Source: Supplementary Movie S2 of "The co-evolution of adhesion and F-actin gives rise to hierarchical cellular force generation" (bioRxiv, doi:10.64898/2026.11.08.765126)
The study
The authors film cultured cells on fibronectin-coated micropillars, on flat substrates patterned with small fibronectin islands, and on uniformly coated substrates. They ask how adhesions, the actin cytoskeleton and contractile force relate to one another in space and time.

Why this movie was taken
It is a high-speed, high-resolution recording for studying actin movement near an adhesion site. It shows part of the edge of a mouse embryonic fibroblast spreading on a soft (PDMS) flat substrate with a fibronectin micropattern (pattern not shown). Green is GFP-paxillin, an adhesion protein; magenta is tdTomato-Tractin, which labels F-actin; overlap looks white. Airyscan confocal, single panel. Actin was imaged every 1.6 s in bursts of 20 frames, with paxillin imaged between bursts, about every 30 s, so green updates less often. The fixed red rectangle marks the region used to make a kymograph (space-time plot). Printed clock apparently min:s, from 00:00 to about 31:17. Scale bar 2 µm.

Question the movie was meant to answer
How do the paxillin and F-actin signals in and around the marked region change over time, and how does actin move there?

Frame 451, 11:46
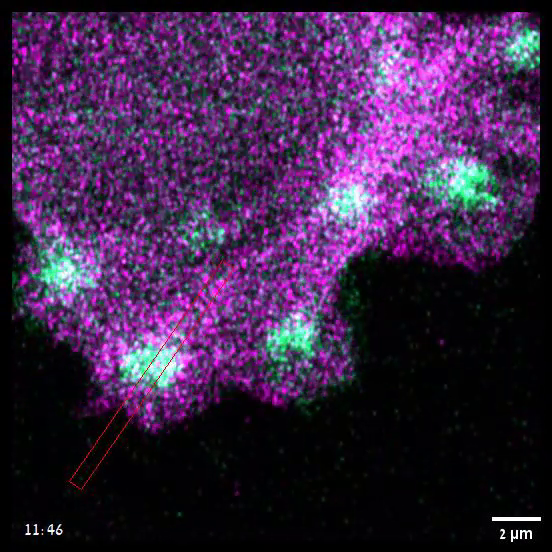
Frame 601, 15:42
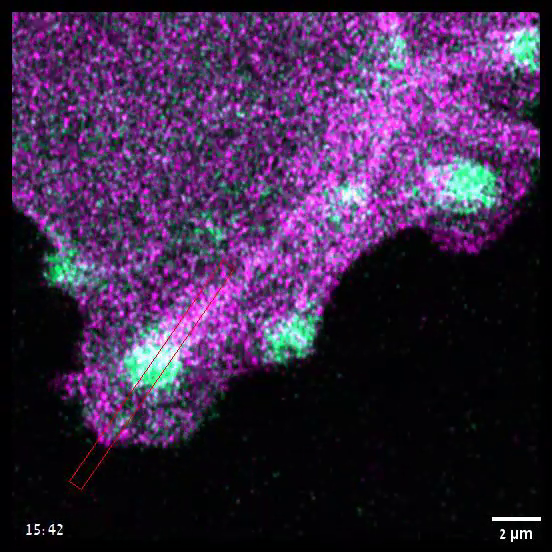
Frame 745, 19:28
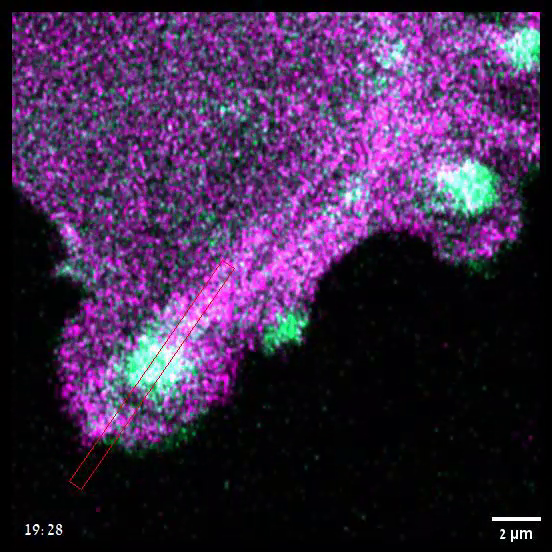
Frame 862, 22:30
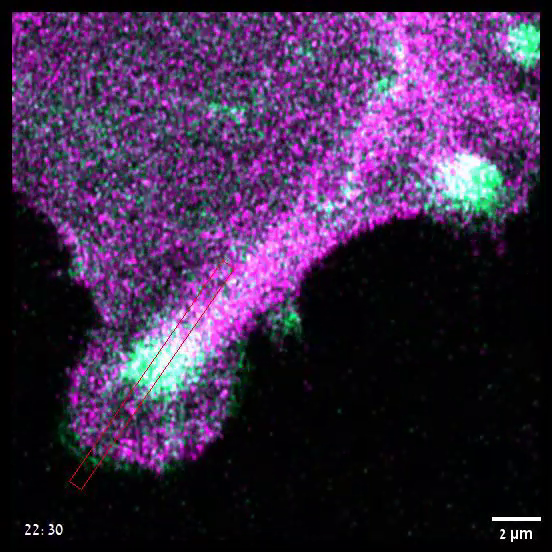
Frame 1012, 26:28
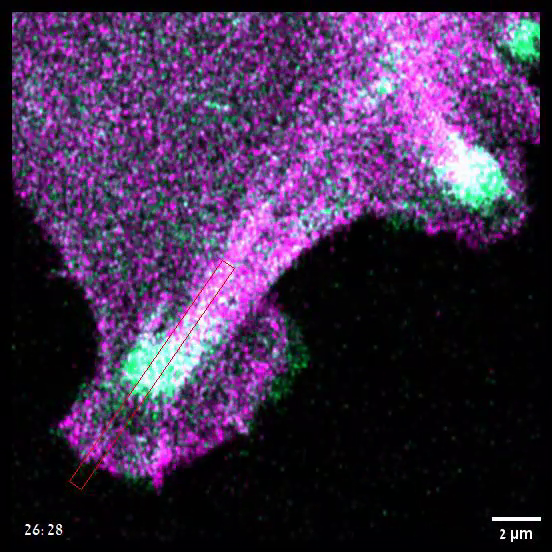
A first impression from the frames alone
The adhesion separates pulsed fast actin ahead from near-static actin behind. In the frames, F-actin-rich patches form repeatedly at the lobe rim (for example frames 548, 616, 685 and 958). The notes track them moving inward at roughly 2-4 µm/min and fading near the outer paxillin margin, with at most a weak drift behind. Slowing of actin at adhesions is known. Less expected is that discrete packets of network vanish at the boundary while the cable behind keeps or gains density without measurable sliding. Inference: the packets are either depolymerised there or captured and realigned into the cable. These alternatives have opposite mass balances.

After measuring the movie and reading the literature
Most actin pulses fade before reaching the adhesion
In this one cell, 21 of 26 followed actin pulses lost half their brightness before reaching the adhesion and none could be followed past its rear, so the adhesion is not shown to be what stops them.

The cause of fading and the fate of the actin cannot be tested in this movie: that needs speckles, photoactivation or perturbation. The result rests on one adhesion in one cell; the other movie is too slow.

The first reader saw actin packets move inward from the lobe rim and vanish at the outer margin of the marked adhesion, with a near-static cable behind. The packets are real. In the red channel, which is free of paxillin, repeated streaks travel at about 70 nm/s, and in 23 of 27 events the edge retracted too little to explain them or advanced.

They do not mostly vanish at the boundary. Of 26 followed packets, 21 fell to half amplitude more than 0.3 µm ahead of the paxillin margin, 4 at it, 1 just beyond, and none passed the rear. The same procedure followed 24 of 26 full-strength synthetic packets past the margin, and 19 of 26 at 60%. The 26 come from neighbouring strips and about a dozen times. A separate regression excludes 30% pass-through at 25-70 nm/s.

Whether fading is set by distance from the edge or by the adhesion is undecided. For distance: similar fade lengths from four starting points, and half-fade close to the margin in the first two of six windows but 0.6-2.0 µm ahead in the other four. Against: the window correlation is not significant, the packet correlation is partly circular, and one flank without much paxillin keeps packets longer.

The cable was flat from frame 600 to 1100, having filled earlier, although clipping may hide small gains. No clear pulse-locked rise appears behind, but slow feeding at 10 nm/s would be nearly invisible. The adhesion shows a weak hint of 10-20 nm/s drift, so near-static is neither shown nor refuted.

Fig. 4A of the source is this event. The paper reports the bursts, the density drop and accumulation behind, and argues from another adhesion and pooled bursts that flow does not slow. Fig. 4A shows no crossing streak. Figs. 3 and S1 contain no flow data.

Fast flow stopping in front of adhesions was published by Alexandrova et al., and slowing within 0.5 µm of mature adhesions is cited by Yamashiro et al.. What remains is a modest caveat on which adhesions packets reach.

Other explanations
1. The adhesion itself gates flow. For: fading close to the margin in 2 of 6 windows; slower fading on one flank in frames 600-870; strong precedent. Against: 21 of 26 packets faded earlier. Probability 0.25 as main cause; added slowing near the margin is not excluded, and adhesions could act over 1-2 µm upstream.
2. Capture and realignment into the cable. For: adhesion and cable fill together before frame 600; the authors propose feeding (Fig. 4D). Against: no clear pulse-locked rise behind (0.04-0.08, about null; one rear zone reaches 0.06 against null 0.05 at 116 s) and a flat cable. Slow feed at 10 nm/s, 30% would be almost invisible. Probability 0.1 as main fate.
3. Fast passage unchanged, as in Fig. 4B-C. Against: 0 of 26 past the rear; 30% pass-through at 25-70 nm/s excluded. Probability 0.02 for this event.
4. Artefact (bleed, clipping, edge motion). Red avoids bleed, the front half of the adhesion is only 1-3% clipped, packets outrun the edge. Probability 0.03.

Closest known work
Nearest: PMC2535565 (Alexandrova 2008; passages read). Same: spreading fibroblasts, paxillin; fast flow (4.5 µm/min) does not penetrate behind focal adhesions, slow flow (0.5 µm/min) behind; whether lamellipodial filaments enter the lamella is left open. Different: phase contrast and rhodamine-actin; no following of discrete packets. Left as new: only where packets lose contrast relative to the margin, for one adhesion.
PMC10733299 (Yamashiro 2023; passages read): actin slows within 0.5 µm of the outer edge of mature adhesions and moves 10-20 nm/s over them. Same slowing, better method.
PMC12642665 (passages read): a model that imposes depolymerisation at a fixed distance from the edge.
PMC2652108 (search abstract only): actin depolymerises toward the lamellipodium rear.

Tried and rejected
Blue-channel kymograph mixed in paxillin; red used instead. First patch correlation was limited by its window. Local lags over adhesion and cable scatter around zero from shared brightness changes; not read as speeds. A check edge and minimum positions were corrupted by the red box; redone off the box. One job gave no output, rerun. Early frames 60-250 had nulls too high. My earlier use of the flanks as a clean control was withdrawn: nulls are high on one side and fading is slower on the other. Correlation of fade point with edge position was downgraded as partly circular.

